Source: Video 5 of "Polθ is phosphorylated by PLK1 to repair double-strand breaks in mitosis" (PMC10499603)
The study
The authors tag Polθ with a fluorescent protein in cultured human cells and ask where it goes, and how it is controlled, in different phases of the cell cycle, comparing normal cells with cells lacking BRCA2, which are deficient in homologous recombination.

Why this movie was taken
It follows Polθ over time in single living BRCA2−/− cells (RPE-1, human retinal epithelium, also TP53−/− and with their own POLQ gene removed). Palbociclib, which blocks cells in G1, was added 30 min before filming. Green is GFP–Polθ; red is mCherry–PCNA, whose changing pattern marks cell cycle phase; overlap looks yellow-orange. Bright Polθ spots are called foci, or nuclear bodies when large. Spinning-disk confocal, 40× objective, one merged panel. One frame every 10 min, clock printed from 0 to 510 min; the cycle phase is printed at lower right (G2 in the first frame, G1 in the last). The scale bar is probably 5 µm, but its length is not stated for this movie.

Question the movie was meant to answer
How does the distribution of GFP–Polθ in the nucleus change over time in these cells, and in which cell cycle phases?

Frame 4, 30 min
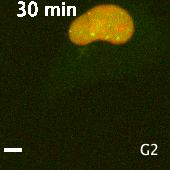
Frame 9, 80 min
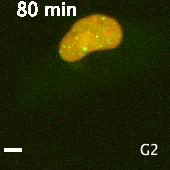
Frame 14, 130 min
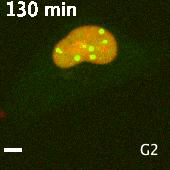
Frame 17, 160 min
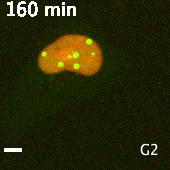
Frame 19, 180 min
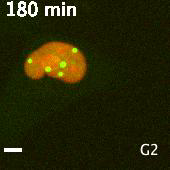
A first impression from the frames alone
In late G2, Polθ rises throughout the nucleus and then condenses into several large bodies within about 40 min. For 80 min the cell holds only small foci. Dispersed Polθ then rises (80 to 110 min), the oldest focus enlarges, and by 130 min about five large bodies stand out while the dispersed pool starts to fall and PCNA stays level. Growth at separate sites in one short window, 80 to 110 min before the nucleus begins to leak, looks like a nucleus-wide switch more than lesions arising independently. Inference: Polθ may pass a concentration threshold for assembly, or a late-G2 kinase may change its affinity. Clustering of resected ends is the main alternative. The background names nuclear bodies but does not explain their abrupt, coordinated onset.

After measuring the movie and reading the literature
Repair enzyme gathers at several sites together
In one human cell lacking BRCA2, the repair enzyme Polθ sat in tiny spots for over an hour and then swelled into about seven large bodies within 10 to 20 minutes, about 90 minutes before division; the paper already shows that such spots form late in G2 and largely fail to form when the kinases CDK1 or PLK1 are blocked.

First, what counts against a novel reading. The kinase test the first reader proposed is already in the source paper: in BRCA2−/− cells, foci in G2 fall from about 88% of cells to about 27% with a PLK1 inhibitor and about 4% with a CDK1 inhibitor (Extended Data Fig. 8c). The text and Fig. 1c also report accumulation in G2 close to mitotic entry. FRAP, z-stacks, damage markers and a test of synchrony against chance could not be run.

What is seen. In this one cell, Polθ sits in small foci holding about 1% of nuclear green until 80 min. The dispersed pool rises about 20% between 60 and 110 min. Foci of at least 15 pixels go from two at 110 min to six at 120 and seven at 130, and the pool begins to fall in the same frame, while PCNA is level. After registration, five of six later sites pass one brightness level in the same 10 min, and two spots at the left edge merge. Area, sharpness and PCNA texture show no focus jump.

What weakens it. Faint earlier spots are not clear at every site, and some bright early spots vanish. Bodies are saturated, and their visible gain is about 16% of the pool's loss, so transfer is not shown.

The one other BRCA2−/− movie shows rise, growth and fall in its followed cell, so 2 of 2 cells, but there three bodies appear over about 30 min, and 230 rather than 90-100 min before M. Three of three other movies that pass through G2 show no large G2 bodies, with other genotypes and display scales.

Cause. A kinase-dependent step in late G2, acting on damage that BRCA2 loss leaves behind, is best supported, by the paper's inhibitor data rather than by this movie. Whether the kinases act on Polθ itself is open: the paper finds its phosphorylation in mitosis and not in interphase cells, and unphosphorylatable Polθ still forms interphase foci in the setting tested. Polθ level alone is unlikely to decide, since both G1 daughters reach a similar dispersed level without large bodies, although nuclear thickness was not corrected. Overexpression may enlarge bodies, and clustering of ends may contribute.

What remains beyond the paper is a description: the 10-min time course, its near-synchrony in one cell, and the inverse pool change in two. That is modest. The first reader's observation is right; the inference of a nucleus-wide switch is partly supported, with its kinase version largely answered in print.

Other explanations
1. Concentration threshold alone (overexpressed from a CAG promoter): for, dispersed pool rises before onset in 2 of 2 cells, and a very bright neighbour in Video 3 is full of large bodies; against, 2 of 2 G1 daughters in this movie reach dispersed 148-158 without large bodies, level with the 154 at G2 onset, and kinase inhibitors remove G2 foci. About 0.07 alone; it may add to the size. Counter-evidence: just after mitosis, dispersed levels of 162-168 do coincide with bodies, and nuclear thickness was not measured. 2. Clustering of resected ends: for, left-edge spots merge by 150 min; against as sole cause, most bodies grow in place. About 0.1; untested, no end marker. 3. Focus or z shift: against, a check and later steady growth. About 0.03. 4. Lesions arising independently: 2 cells, and no null model for synchrony was run. About 0.05. These need not exclude each other or the kinase step.

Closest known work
PMC10499603 (source; opened): the nearest known result, same cells, same G2 accumulation, and dependence on CDK1 and PLK1 (Extended Data Fig. 8c). Left as new: only the 10-min time course, near-synchronous growth in one cell, and the inverse change of the dispersed pool in two. PMC10687250 (passages opened): Polθ supports gap-filling in G2/M in BRCA1-deficient cells; no Polθ bodies in what I read. PMC12661054 (passages opened): CIP2A affects GFP-Polθ foci in prometaphase BRCA2−/− cells; mitosis, not G2. PMC9602295 (passages opened): review of binding, bridging and droplet models for repair foci. PMC12539802 and PMC8924372 (abstracts only): condensates of TopBP1 and of viral proteins, analogies only. Searches 24-27, 30-33 and 39 returned no paper on Polθ condensation kinetics in G2.

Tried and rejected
My first draft ranked a mitotic kinase low (0.08) from the text alone; Extended Data Fig. 8c, opened afterwards, contradicts that and I have reversed it. Rejected: focus jump, bleaching, duplicated frames. A fixed concentration threshold was found insufficient in 2 of 2 G1 daughters, with no correction for thickness. A fixed lead time to mitosis was not supported (about 90-100 against about 230 min). Mass balance failed in G2, and in G1 too: the left daughter's dispersed signal rises by about 49,000 units while its body loses about 5,700, so G1 release from bodies does not explain the rise. In Video 3 a bright spot at 390 min and another at 400 min were gone within 10-20 min. Not possible here: a null model for synchrony (2 cells), FRAP, z-stacks, damage markers, graded expression.

